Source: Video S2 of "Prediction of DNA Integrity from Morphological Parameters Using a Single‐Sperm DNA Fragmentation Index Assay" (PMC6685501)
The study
The authors prepare human donor sperm on glass cover slides with chemically immobilised hyaluronic acid (HA), then air-dry and stain them, so that the shape of each cell and the integrity of its DNA can be measured in the same single sperm. They ask whether the two are related.

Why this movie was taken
It belongs to the description of the preparation, at the live stage before drying and staining. Thawed, washed donor semen is placed as a drop on the HA-functionalised glass. The view is a single grey-scale, transmitted-light panel; no fluorescent marker is visible, so there are no colours to interpret. There is no printed clock, scale bar or label, and frame interval and magnification for this movie are not stated. Many of the 757 frames are repeats (about 164 distinct).

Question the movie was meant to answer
How do the heads and tails of individual live sperm behave over time on the HA-coated glass, and do all cells in the field behave alike?

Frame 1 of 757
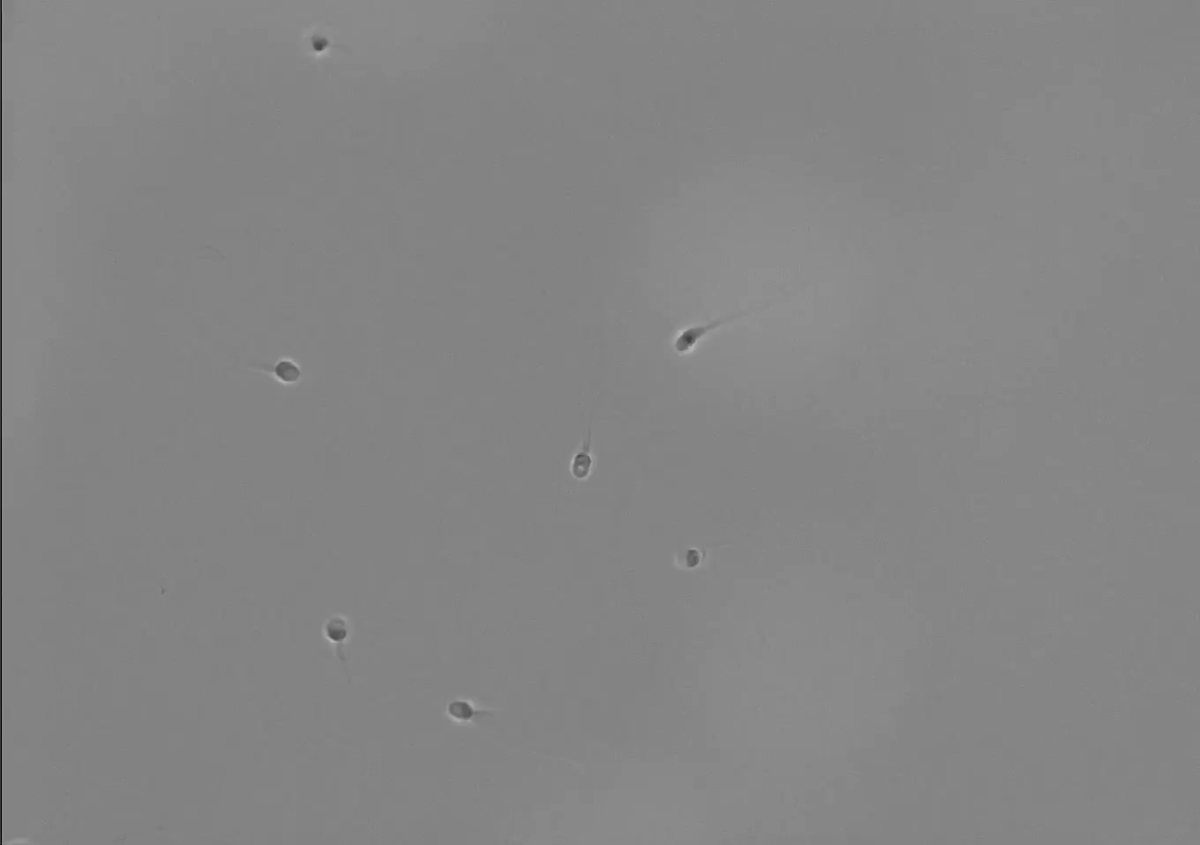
Seven human sperm lie well apart on glass carrying immobilised hyaluronic acid (HA), the sugar polymer that fills the matrix around the egg. Each cell has a head, with condensed DNA under an acrosomal cap, then a midpiece packed with mitochondria and a long flagellum, where dynein motors slide microtubules to make the bending wave. In other work, mature sperm with an intact acrosome bind HA through head-membrane proteins such as PH-20 (SPAM1), while immature cells tend not to. A bound cell is typically held by its head while its tail keeps beating. The movie can therefore test which heads stay put, which tails beat, and whether all the cells behave alike.

The cells already differ. Several heads present a broad oval face, as expected if they lie flat, and one near the centre has a pale spot that may be a nuclear vacuole. Another tapers into a thick neck, through either a tilted head or retained cytoplasm. Most tails show only near the head, probably because the rest is beating or out of focus, and two cells show almost none. Tails point in different directions, so no common flow is aligning them. A single frame cannot separate bound, swimming and dead cells.

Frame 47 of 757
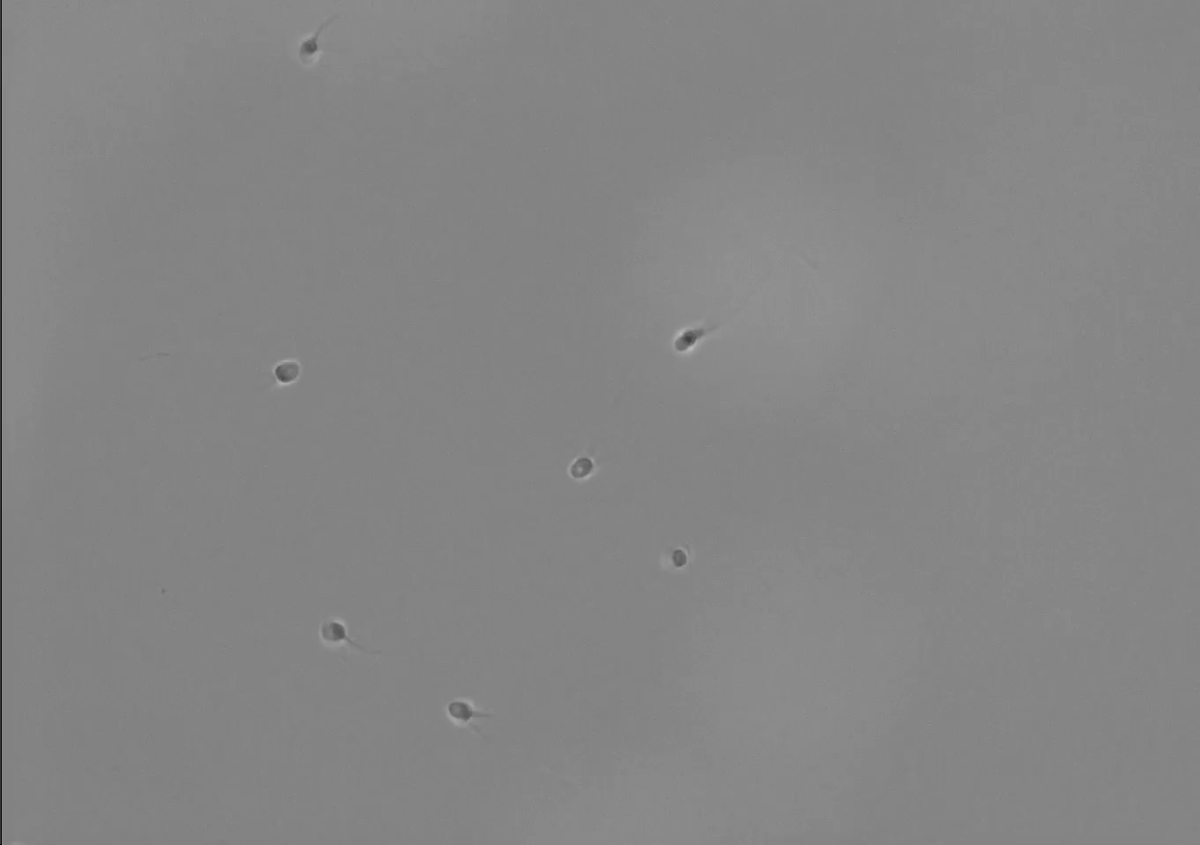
The sperm are alive and beating against a hold on their heads, which is how HA-bound cells are expected to behave. All seven flagella change direction or shape, so dynein is still bending them, while five heads stay essentially in place. The central head rocks, its pale spot moving with it, as though it pivots on a small contact.

The two cells that first showed almost no tail do have one; it had been hidden by its beat or by focus. These are also the exceptions: the uppermost cell and the one below and beside the central cell creep steadily, by roughly half a head length. Both move roughly head-first, and their neighbours stay put, so flow is unlikely. Probably they are weakly attached, their bonds slipping under flagellar thrust; very slow swimming remains possible.

The tapered cell keeps its thick neck while its tail beats, so a brief tilt is unlikely; retained cytoplasm or a fixed tilt would fit. Holding alone does not prove HA-specific binding, because sperm also stick to glass.

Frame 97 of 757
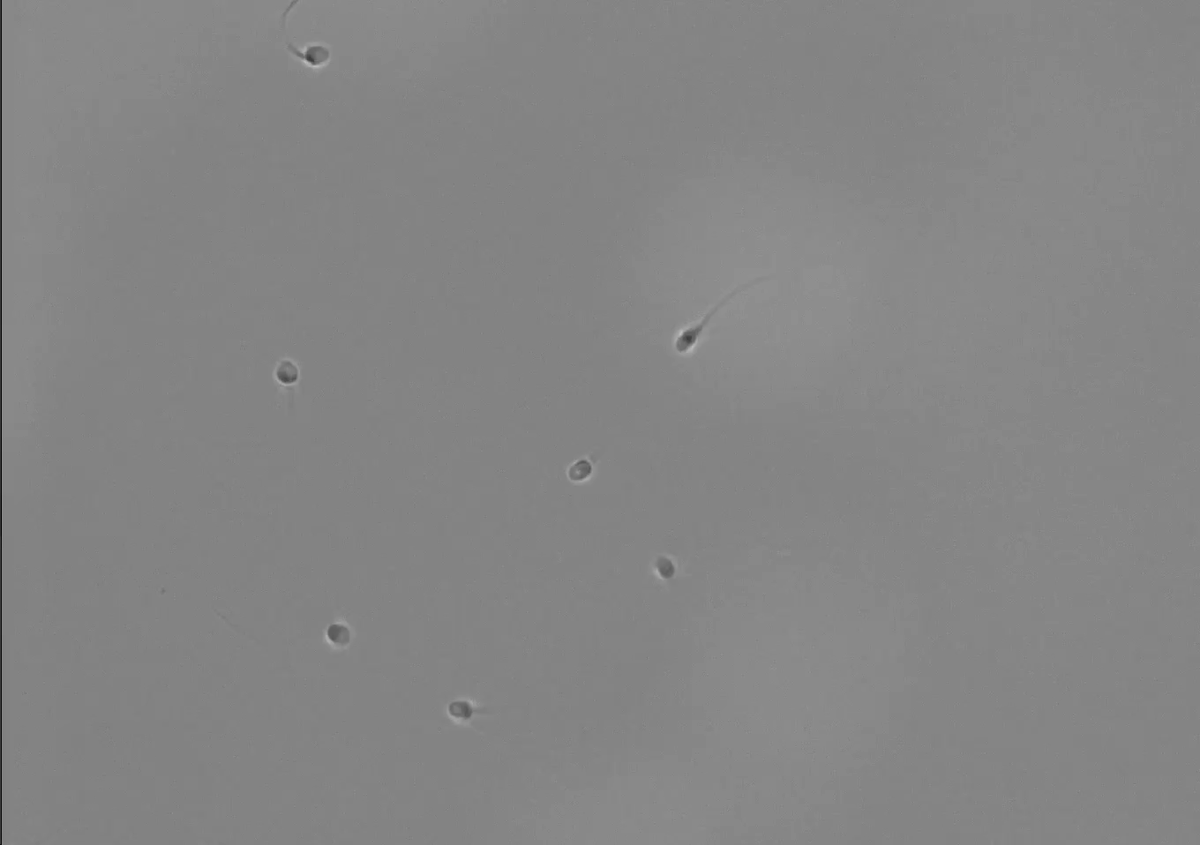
The flagella keep delivering force, and its effect depends on how each head is held. The tapered cell is held firmly: its head stays put and turns little while its long tail sweeps from side to side. Its neck thins and thickens with the beat, so my retained-cytoplasm reading is weaker; blur from the moving tail base explains much of it.

The lower-left cell spins on the spot. Its head does not travel, but its dark rear and tail base pass from the side facing the bottom cell, over the top, to the opposite flank, about half a turn anticlockwise. The left-hand cell turns the same way by roughly a right angle, its tail passing from its left side to below it. A small contact that resists pulling but not torque would allow both.

The uppermost cell has a looser hold: its head shifts by about half a length and swivels widely, its tail ending on the opposite flank.

The cell below and beside the central one creeps on, now sideways to its head axis rather than head-first as I wrote earlier. This fits a slipping or stepwise re-forming attachment better than free swimming, though the bonds themselves are not visible.

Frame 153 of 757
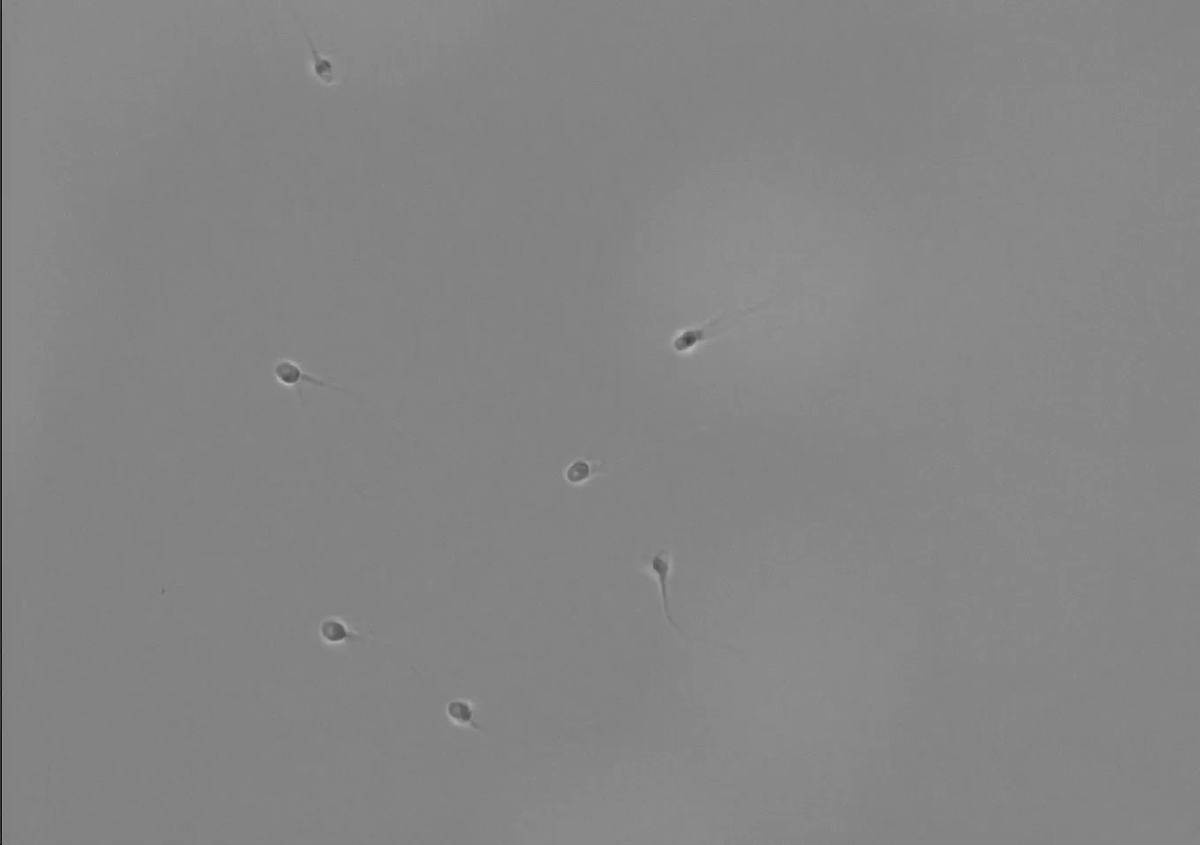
The heads remain tethered while their flagella turn them, and this interval shows rotation more than travel. The left-hand cell pivots almost on the spot: its head axis turns as its tail swings from below it to the side facing the central cell. The uppermost cell swivels back and forth through a wide angle with only a small net shift, as expected for a contact that resists pulling but not torque. The tapered and bottom cells keep their heads nearly fixed while their tails swing.

The cell beside the central one nearly stops creeping. Instead its head alternates between a tailless oval and a narrow, tapered profile with a long tail in view, probably by rolling or tilting on its attachment. Taper can therefore be a matter of orientation, which further weakens retained cytoplasm as the explanation for the tapered cell.

The lower-left cell continues to spin in place: the dark rear of its head goes from its left flank, through below, to the right, and its tail follows. That is another half turn anticlockwise, so the whole cell is turning and not just the tail. No cell detaches, but bond type remains untested.

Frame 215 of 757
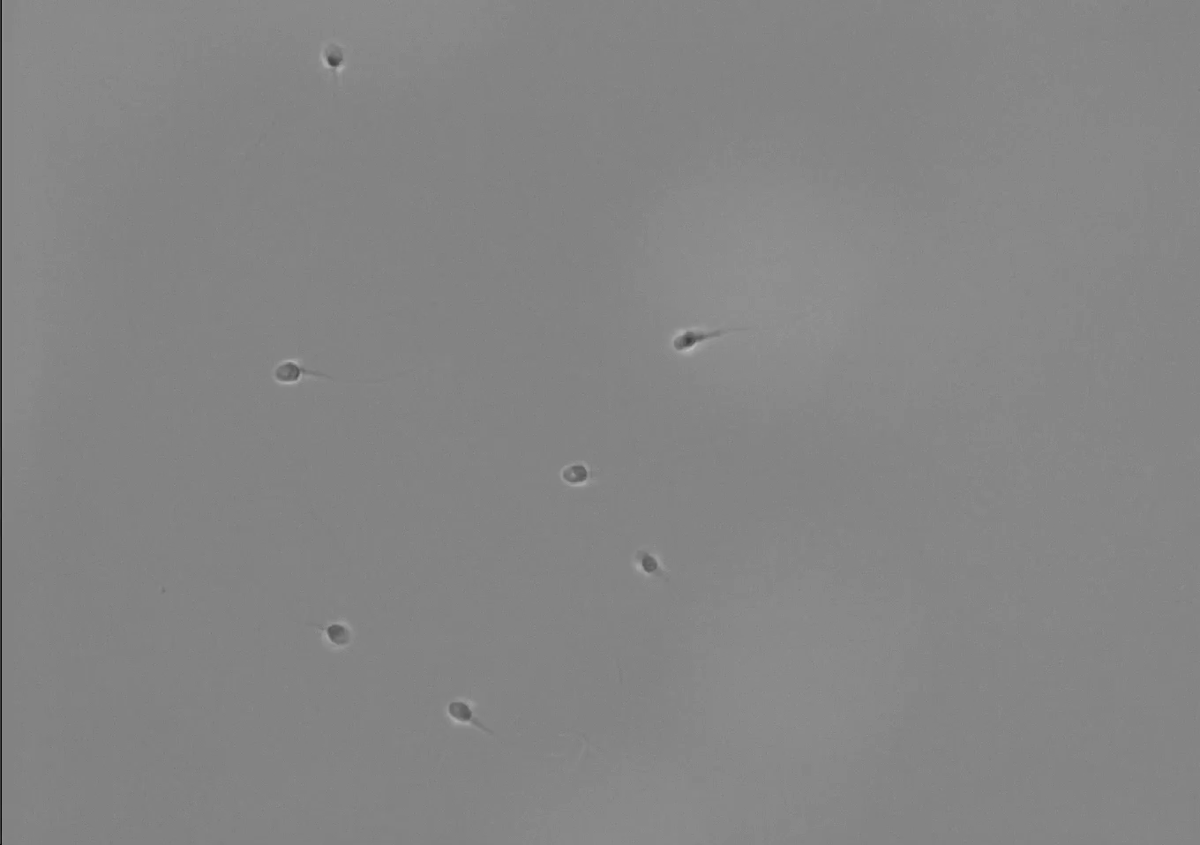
The sperm stay tethered, but some holds now let flagellar torque turn whole cells. The uppermost cell pivots in one direction rather than back and forth: its tail passes from above the head, round one flank, to below it, about a half turn anticlockwise, while the head shifts only about half its length. The lower-left cell makes nearly a half turn the same way without any travel; its tail is often hidden, but the boundary between its pale front and dark rear shows the head itself going round. In other work, human sperm tethered by the head revolve around the anchor when the flagellar beat is asymmetric (PMC5680276), and that probably applies here.

The cell beside the central one again alternates between oval and tapered profiles, supporting a roll or tilt, and creeps slightly sideways. Its flagellum once bends into a deep hook beside the head, showing that dynein can drive strong curvature; one such bend does not establish hyperactivation.

The left-hand, bottom and tapered cells keep their heads nearly fixed as their tails swing, so hold strength or geometry differs among live neighbours.

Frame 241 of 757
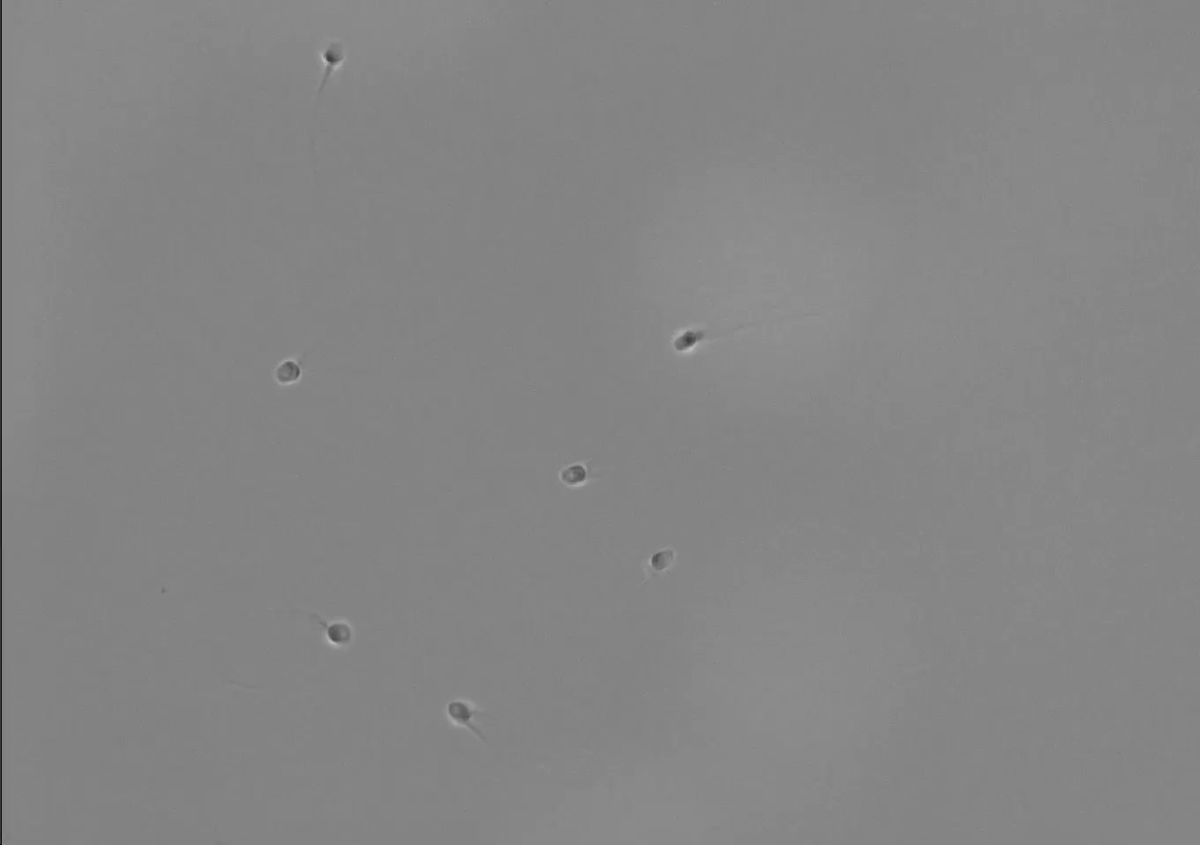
The cell beside the central one is now putting the most bending force into its hold. Its flagellum curls twice into a deep hook on the same side of the head, straightening between, so the earlier hook was not a one-off. Repeated, one-sided bending probably means dynein activity is biased across the flagellum. Asymmetric beating is a feature of hyperactivation, but a tethered cell seen in sparse frames cannot establish that. The head turns by roughly a right angle and shifts about half its length, consistent with a loose, rotatable attachment.

The uppermost cell has largely stopped turning: its tail stays mostly below its head, so the half-turn I linked to circling was not sustained. The other heads hold position while their tails move. The bottom cell's tail looks forked, but single-tailed views on either side suggest two phases of one fast beat captured in one frame, rather than a two-tailed sperm.

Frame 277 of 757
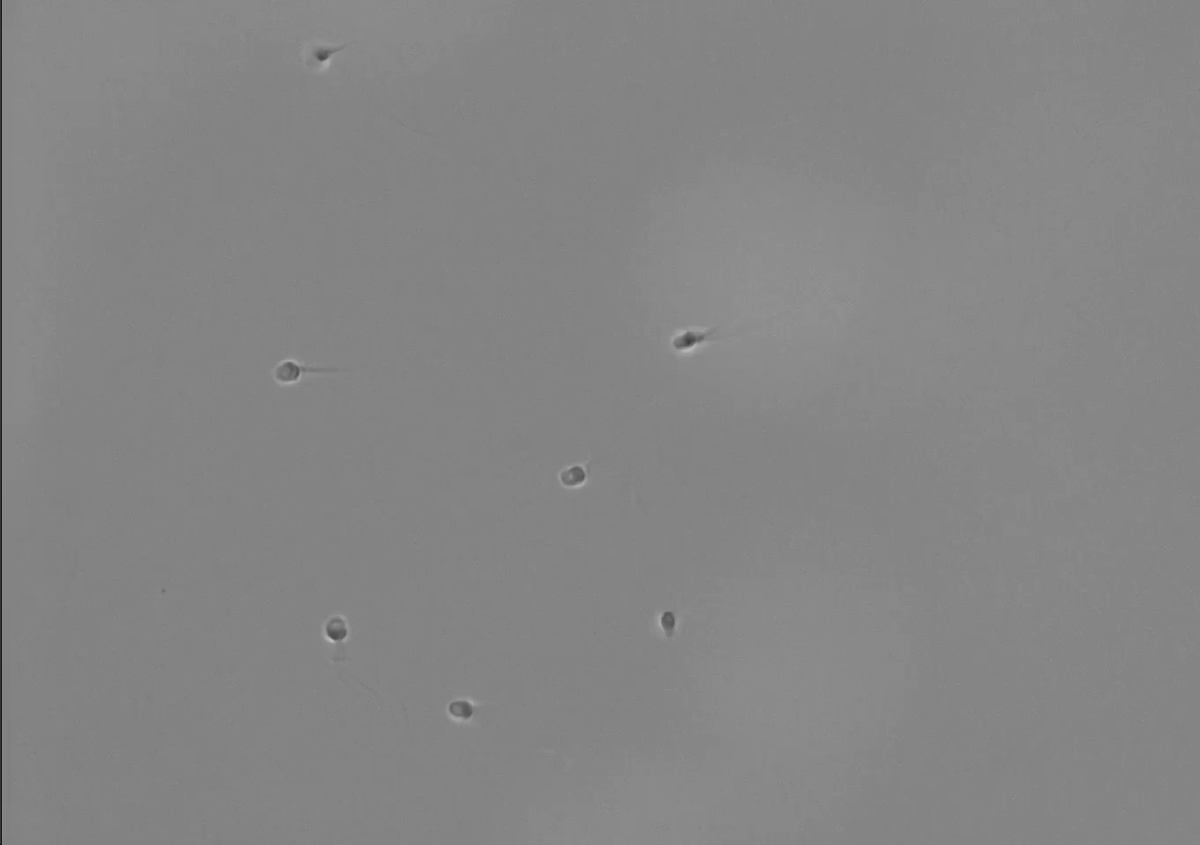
The loosest hold has probably failed: the cell beside the central one appears to detach, the first sperm here to do so. After again alternating between tapered and oval profiles, its head blurs while its flagellum stays in focus, first hooked, then S-shaped, then hooked again. The head has most likely lifted off the glass. It returns to focus about two to three head lengths farther from the central cell, too far for a pivot about the old contact. Strong, one-sided bends could have levered the head off a few weak bonds, although the tail might have stayed stuck. Whether the head has rebound is not yet clear.

The uppermost cell resumes turning, its tail swinging unevenly from below the head to the opposite flank, so its pause was temporary. The lower-left cell keeps spinning in place: the dark rear of its head turns from the left flank to below, about a quarter turn in the same anticlockwise sense, and its tail follows. The remaining heads hold while their flagella beat, so a shared current is unlikely to have freed one cell alone.

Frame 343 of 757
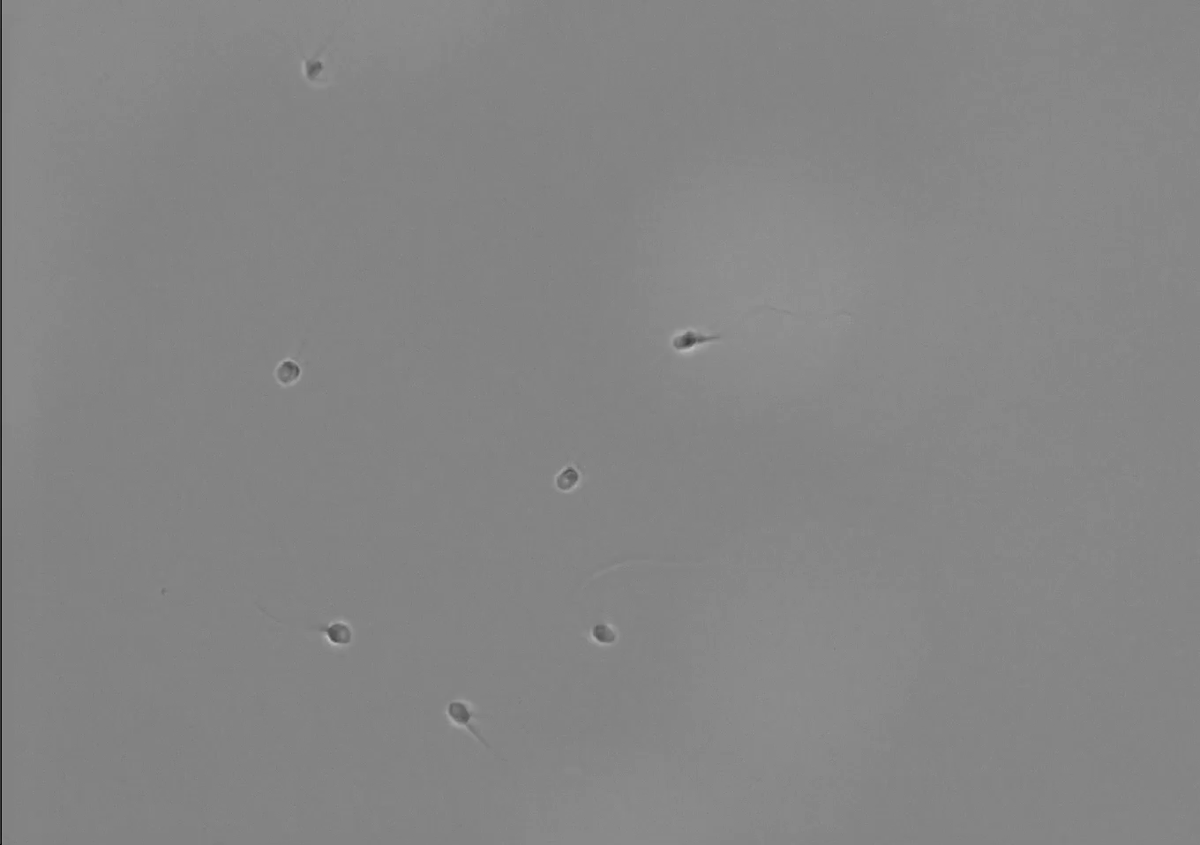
The freed sperm has not settled into a firm hold: it lifts off again, which strengthens the case for detachment. Its head first shows as a sharp profile, then fades, and for a time only a bent, blurred flagellum and a faint smear mark the cell. The head then returns to focus about three head lengths away, toward the lower-left cell, with its long tail arching back beside it. That tail was a dark line while the cell was loose and is now a pale one, so it probably lies at a different height above the glass and the cell has settled in a new posture. It probably makes brief contacts with the HA surface and breaks them as its flagellum pushes. Whether the latest contact will last is unknown.

The lower-left cell turns by most of a circle without leaving its spot, its rear and tail base passing from below, through the right side and above, to the left. The uppermost cell now slips more than it turns: its head creeps about three-quarters of a length, mostly away from its tail, as flagellar thrust would drive it.

The central head rotates and shifts only slightly. The tapered, left-hand and bottom cells keep their heads nearly in place while their tails change direction.

